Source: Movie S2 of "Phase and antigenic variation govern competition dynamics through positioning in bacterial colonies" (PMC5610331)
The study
The authors grow colonies of the bacterium Neisseria gonorrhoeae on agar as a simple model biofilm. They ask how type IV pili, surface polymers that mediate attraction between cells, and genetic variation in pilin affect where cells sit in a colony and how they compete.

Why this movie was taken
It is a high-resolution detail of a larger time lapse of colony growth (Movie S1). Two wild-type strains, piliated when inoculated and differing in their fluorescent label (red wt, Ng106; green wt, Ng165), were mixed 1:1, and a small droplet (0.25 µl) was placed on an agar plate kept at 37 °C with CO2. Each frame overlays brightfield with red and green fluorescence. The colours mark which strain a cell descends from; they do not report piliation. Images were taken every 30 min with a 40× air objective as a grid of neighbouring fields, so straight seams may be visible. The printed clock is in hours:minutes, from 00:00 to 14:30. Scale bar 50 µm.

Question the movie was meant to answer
How do the edge of the colony and the spatial arrangement of the two labelled strains change over time, if at all?

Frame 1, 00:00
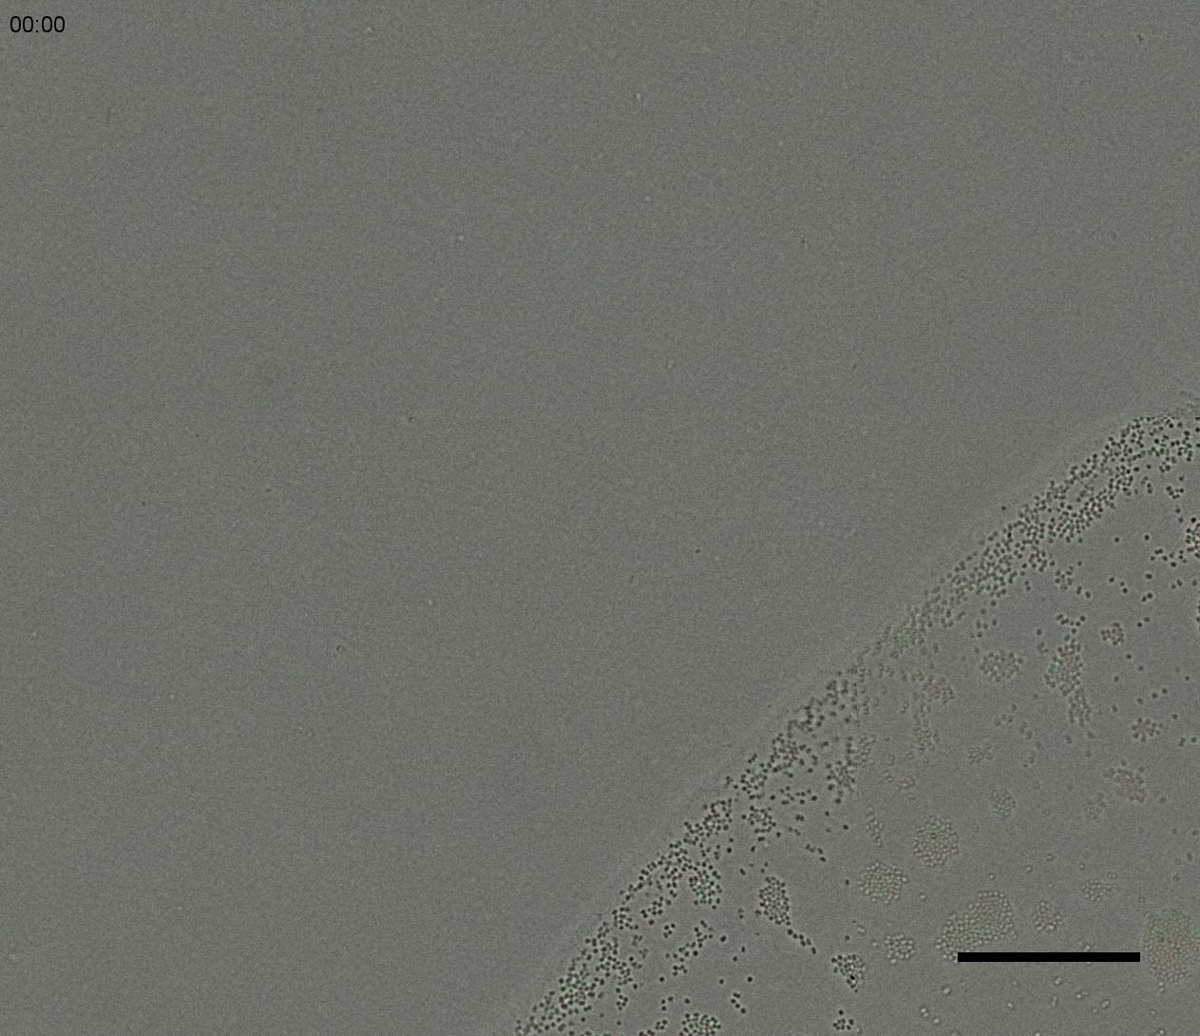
This is the margin of a newly seeded gonococcal colony: two wild-type lineages, Ng106 and Ng165, differing in fluorescent label and piliated when inoculated. *Neisseria gonorrhoeae* cells are cocci, typically paired as diplococci, that extend and retract type IV pili. From other work, pili on neighbouring cells bind one another and their retraction pulls cells together into round microcolonies (PMC4565587), so a colony's architecture reflects both growth and active attraction. Pilin also varies genetically: recombination of silent copies into *pilE*, or phase variation, can weaken or abolish piliation in a cell's descendants. In other gonococcal colonies on agar, cells with fewer pili or weaker pilus bonds sorted outward to the front (PMC4625442). The labels trace ancestry only, so they can show whether the edge stays mixed or comes to be dominated by a few lineages, but not which cells have pili.

At this point the cells are still distributed much as inoculation left them. A crowded, roughly one-layer rim some 20 µm wide marks the droplet boundary, probably because the drying fluid carried cells there. Behind it lie single cells and pairs, along with rounded or oval clusters of a few cells to roughly a hundred, consistent with pilus-mediated aggregation, perhaps begun in the liquid. The agar outside is uncolonised. Label signal is still faint, but both strains appear among the clusters and neither holds a continuous stretch of the edge.

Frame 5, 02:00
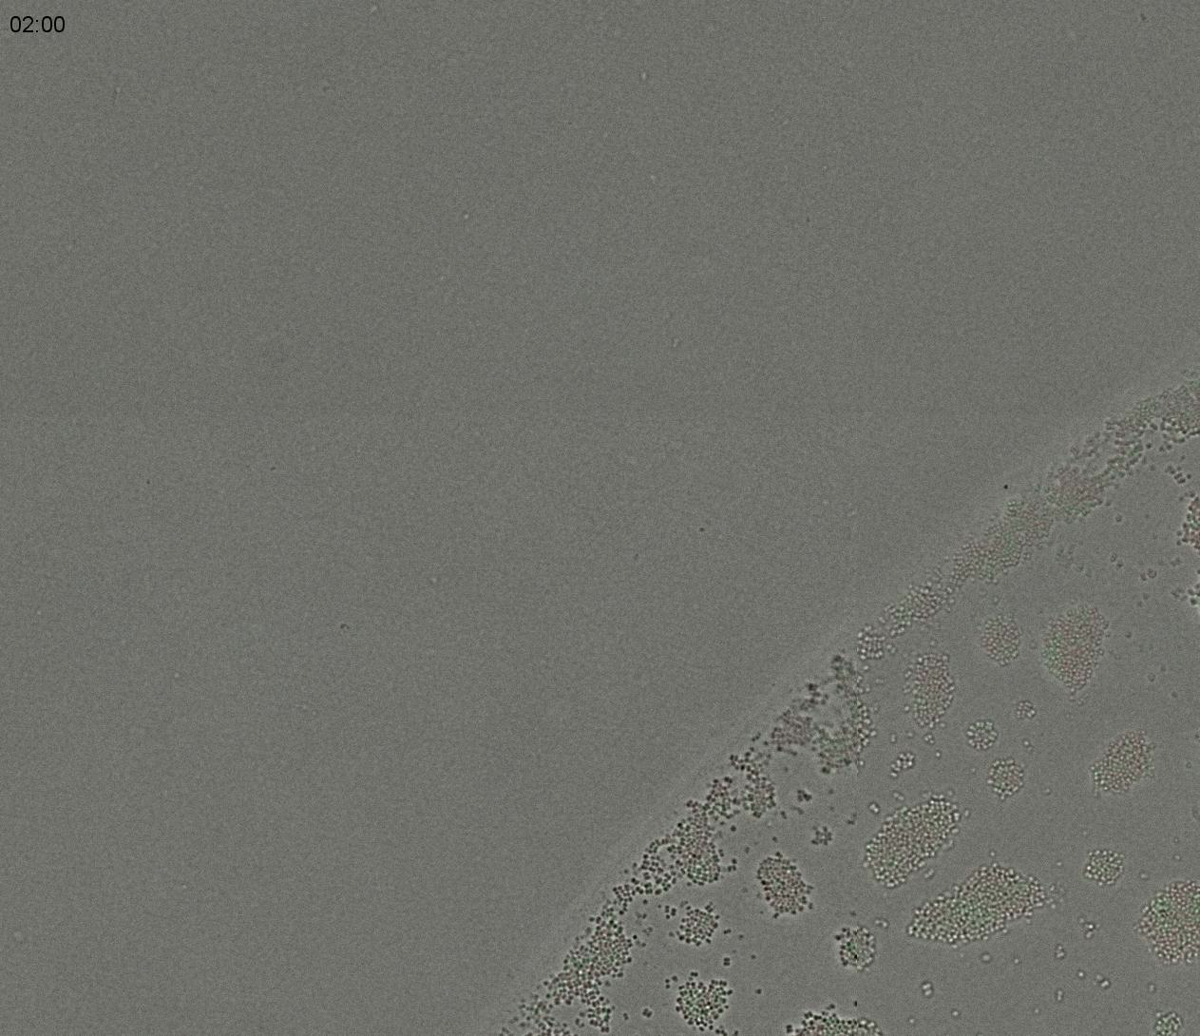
The gonococci are condensing locally rather than expanding outward. Clusters behave like cohesive, slow-flowing droplets: two neighbouring round ones formed a cell bridge by 01:00, had fused into one elongated body by 01:30 and were still oval at 02:00. Other clusters pulled in their tails and rounded up, while the spaces between them lost many of their loose cells. Type IV pilus binding and retraction probably drive this, since division alone would not clear gaps or draw in tails, although surface tension of the thin liquid film could help. Division probably adds to the growing clusters too.

The rim is also coarsening from a loose band into dense clumps, but it has not measurably advanced onto bare agar. Label signal is now clearer, and both Ng106 and Ng165 descendants lie intermingled within single clusters and along the rim, so aggregation joins cells regardless of lineage. The dark and bright cell appearances reflect focus, not different cell states.

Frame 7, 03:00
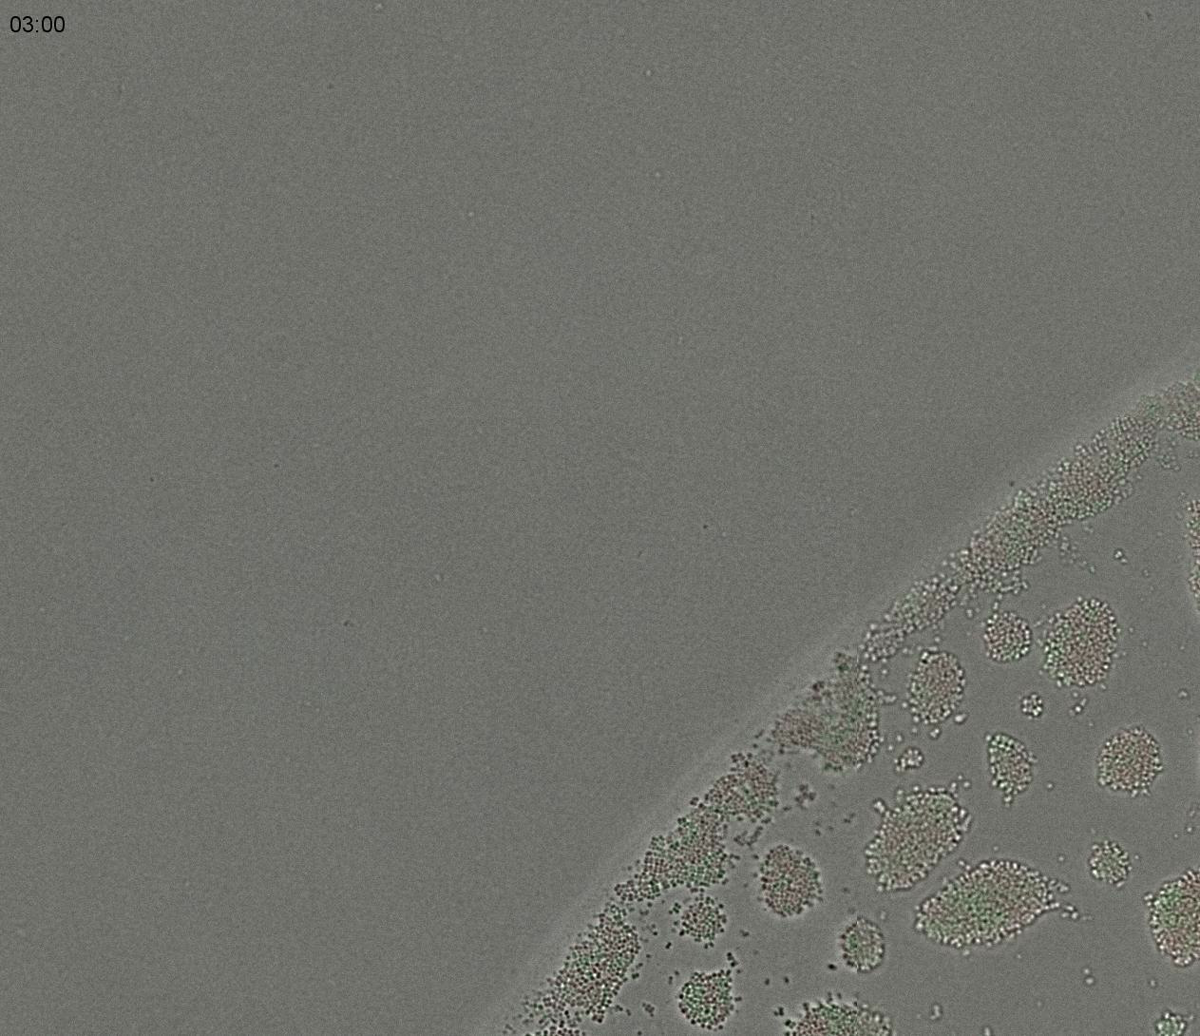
The microcolonies continue to coalesce and relax like viscous droplets while the cells in them divide. Two small neighbouring clusters made contact by 02:30 and formed a single elongated body by 03:00. An oval cluster nearby became nearly round, and the larger elongated ones grew broader but remain oval. That lag fits droplet-like relaxation, in which bigger aggregates take longer to rearrange, probably because pilus bonds keep breaking and reforming. Several clusters also enlarged without visibly merging, so division is probably adding cells, with some recruitment possible.

At the rim, cells filled most of the gap in a ring-shaped clump, and neighbouring clumps thickened into a more continuous band, yet the outer boundary still has not clearly advanced. Some cells sit loosely beside clusters, including a short tail on the largest. They could be newly divided, not yet recruited or less adhesive; the labels cannot tell. Ng106 and Ng165 descendants remain finely mixed, with no lineage sectors.

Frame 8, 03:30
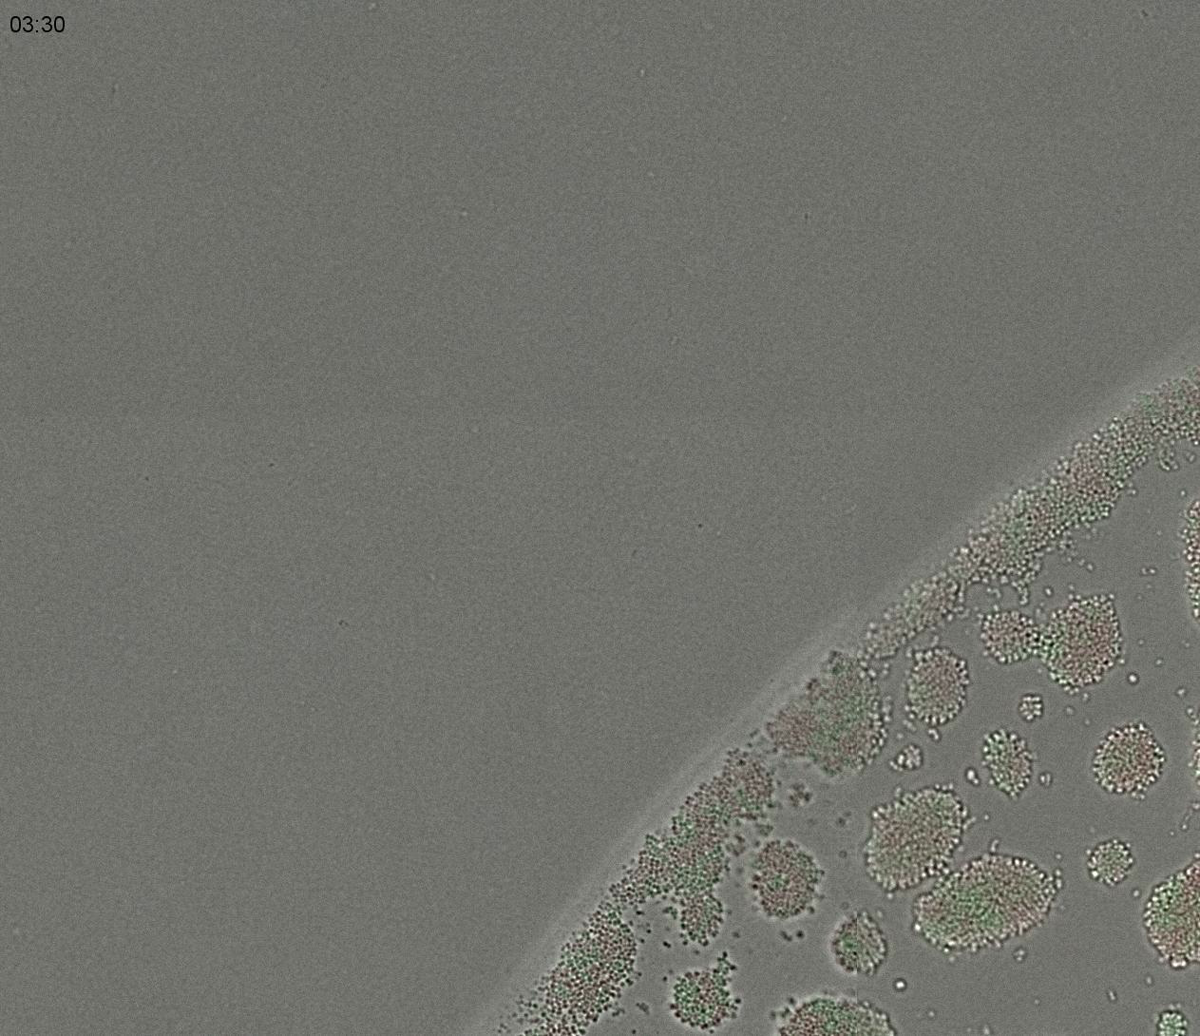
The gonococcal microcolonies are still dividing and coalescing, and growth now seems to bring neighbours within reach of one another. A small cluster and its larger neighbour near the rim have formed a narrow cell bridge, although their centres barely moved. Expansion probably closed most of the gap, then pili bound across the last few micrometres. The two largest clusters have also nearly met as both broadened in place.

Cohesion continues to reshape individual clusters: the largest has lost most of its tail, and a wedge-shaped one is now more oval. The tail's shortening favours recruitment or retraction of those cells over poor adhesion, though a few could have detached. At the rim, clumps have thickened and one small inner cluster has joined the band, so consolidation still runs inward and along the margin, without clear advance onto bare agar. Both lineages remain finely mixed, and no sectors have formed.

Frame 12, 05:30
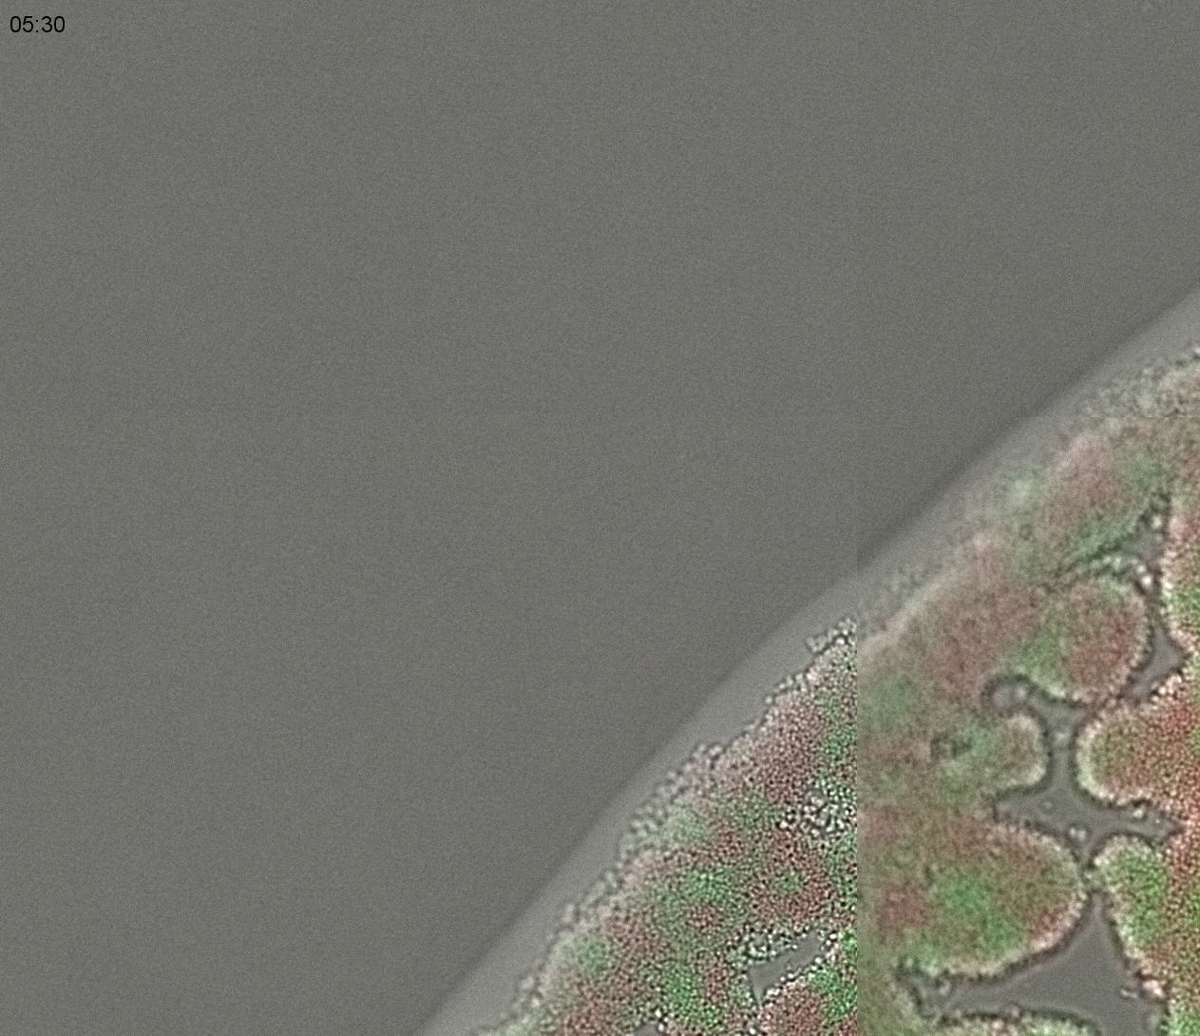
The microcolonies have knitted together into a colony sheet, with growth closing gaps faster than merged bodies can round up. The two largest clusters fused by 04:00. Between 04:30 and 05:30 this body, the bridged pair and several neighbours joined the thickening rim, leaving only narrow channels behind it. Division probably supplies the volume, while pilus bonds hold the contacts. The large body still has protruding lobes, which fits slow relaxation of bigger aggregates and perhaps confinement by its neighbours.

The outer cells have now crept several micrometres onto bare agar, though focus differences across the seam make the distance uncertain. The margin is also no longer uniform: ragged rows and small tufts of loosely packed cells project from parts of the tighter rim, the first sign that some outer cells cohere less well. The smooth band ahead of them widened too, probably a liquid meniscus around a thicker colony.

Label signal is stronger, and fine mixing is giving way to patches many cells wide. An Ng165-rich patch persists inside the fused body, suggesting that daughters stay together faster than rearrangement disperses them. Both lineages still occupy the edge, without radial sectors.

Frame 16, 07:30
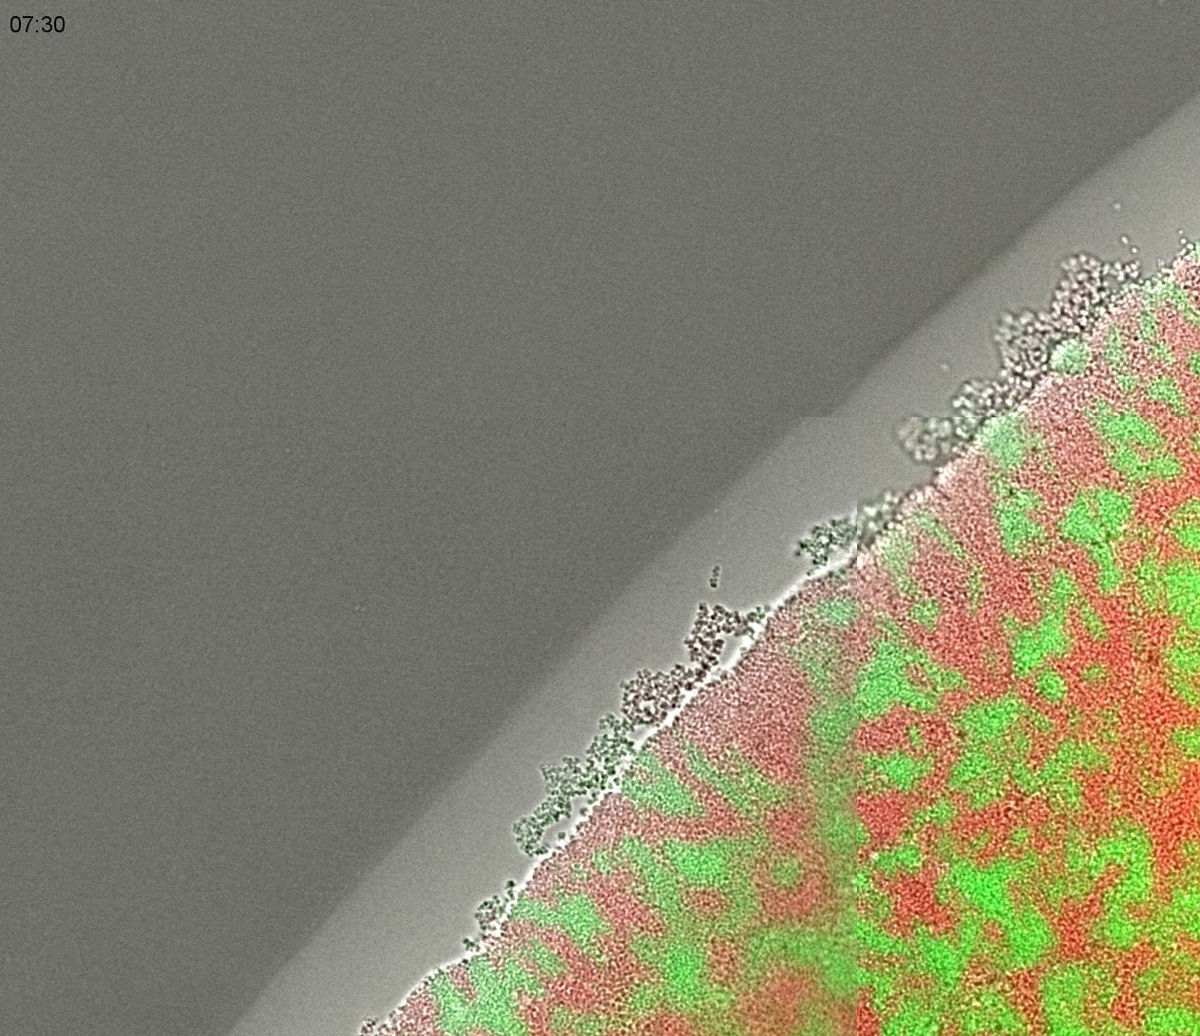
The merged microcolonies have become one continuous colony whose growth now pushes outward. Cells filled the last channels by 06:30, and the dense front has advanced roughly 20 µm, about ten cell widths, beyond its 05:30 position. With the gaps gone, division probably spends more of its volume on spreading and thickening; the wider liquid meniscus and stronger label signal fit a thicker colony.

The margin has also separated into a tight, smooth-edged body and loose lobes of cells ahead of it. The ragged fringe had become distinct lobes by 06:00, and they grew as the front advanced. Several are mostly Ng165 or mostly Ng106, suggesting local outgrowths from few founders in both strains. Weaker cohesion, perhaps through pilin variation, is my leading guess: in other gonococcal colonies, cells that lost pili near the front were expelled from the bulk and spread along it (PMC4625442). Meniscus fluid could also loosen outer cells, and the labels cannot show piliation.

Inside, lineage patches have coarsened and sharpened. Near the rim some are stretched toward the edge, as outward growth would produce: the first hint of radial sectors, though both lineages still share the front. One small Ng165 domain at the boundary stays round instead and has bulged slightly outward since about 07:00.

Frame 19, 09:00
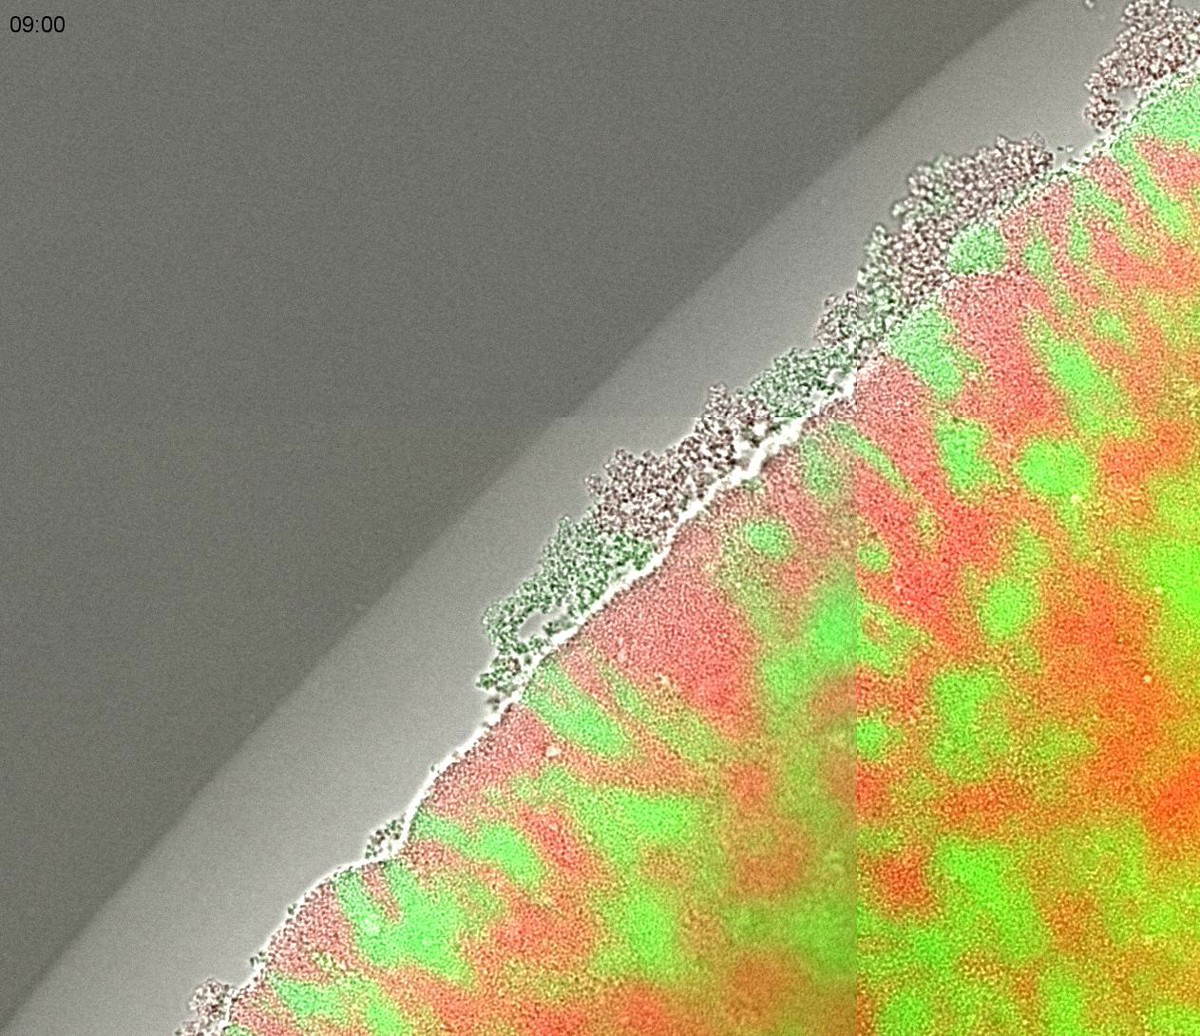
The colony is still growing outward, and its margin now behaves as two populations. The dense body advanced about 35 µm, some twenty cell widths, with a smooth boundary. Ahead of it, loose lobes widened and joined into a nearly continuous fringe along part of the margin, still built of blocks that are mostly Ng165 or mostly Ng106.

Elsewhere small tufts came and went, leaving the dense front almost bare, although the same meniscus lies ahead of it. That weakens the idea that fluid alone loosens outer cells and favours inherited weaker cohesion, probably through pilin variation. One stretch of fringe, an Ng165 lobe and the Ng106 lobe beside it, also slid some 25–30 µm along the edge relative to the sectors behind, mostly between 07:30 and 08:00, while lobes farther along stayed put. Such a quick shared shift fits loose rafts weakly bonded to the body, perhaps pushed by growth or moving fluid.

Inside, patches near the front moved outward almost with it while deeper ones moved less, so they stretched into short radial sectors. Both lineages still share the edge. Blurring deeper inside probably reflects out-of-focus signal from a thickening colony, not renewed mixing.

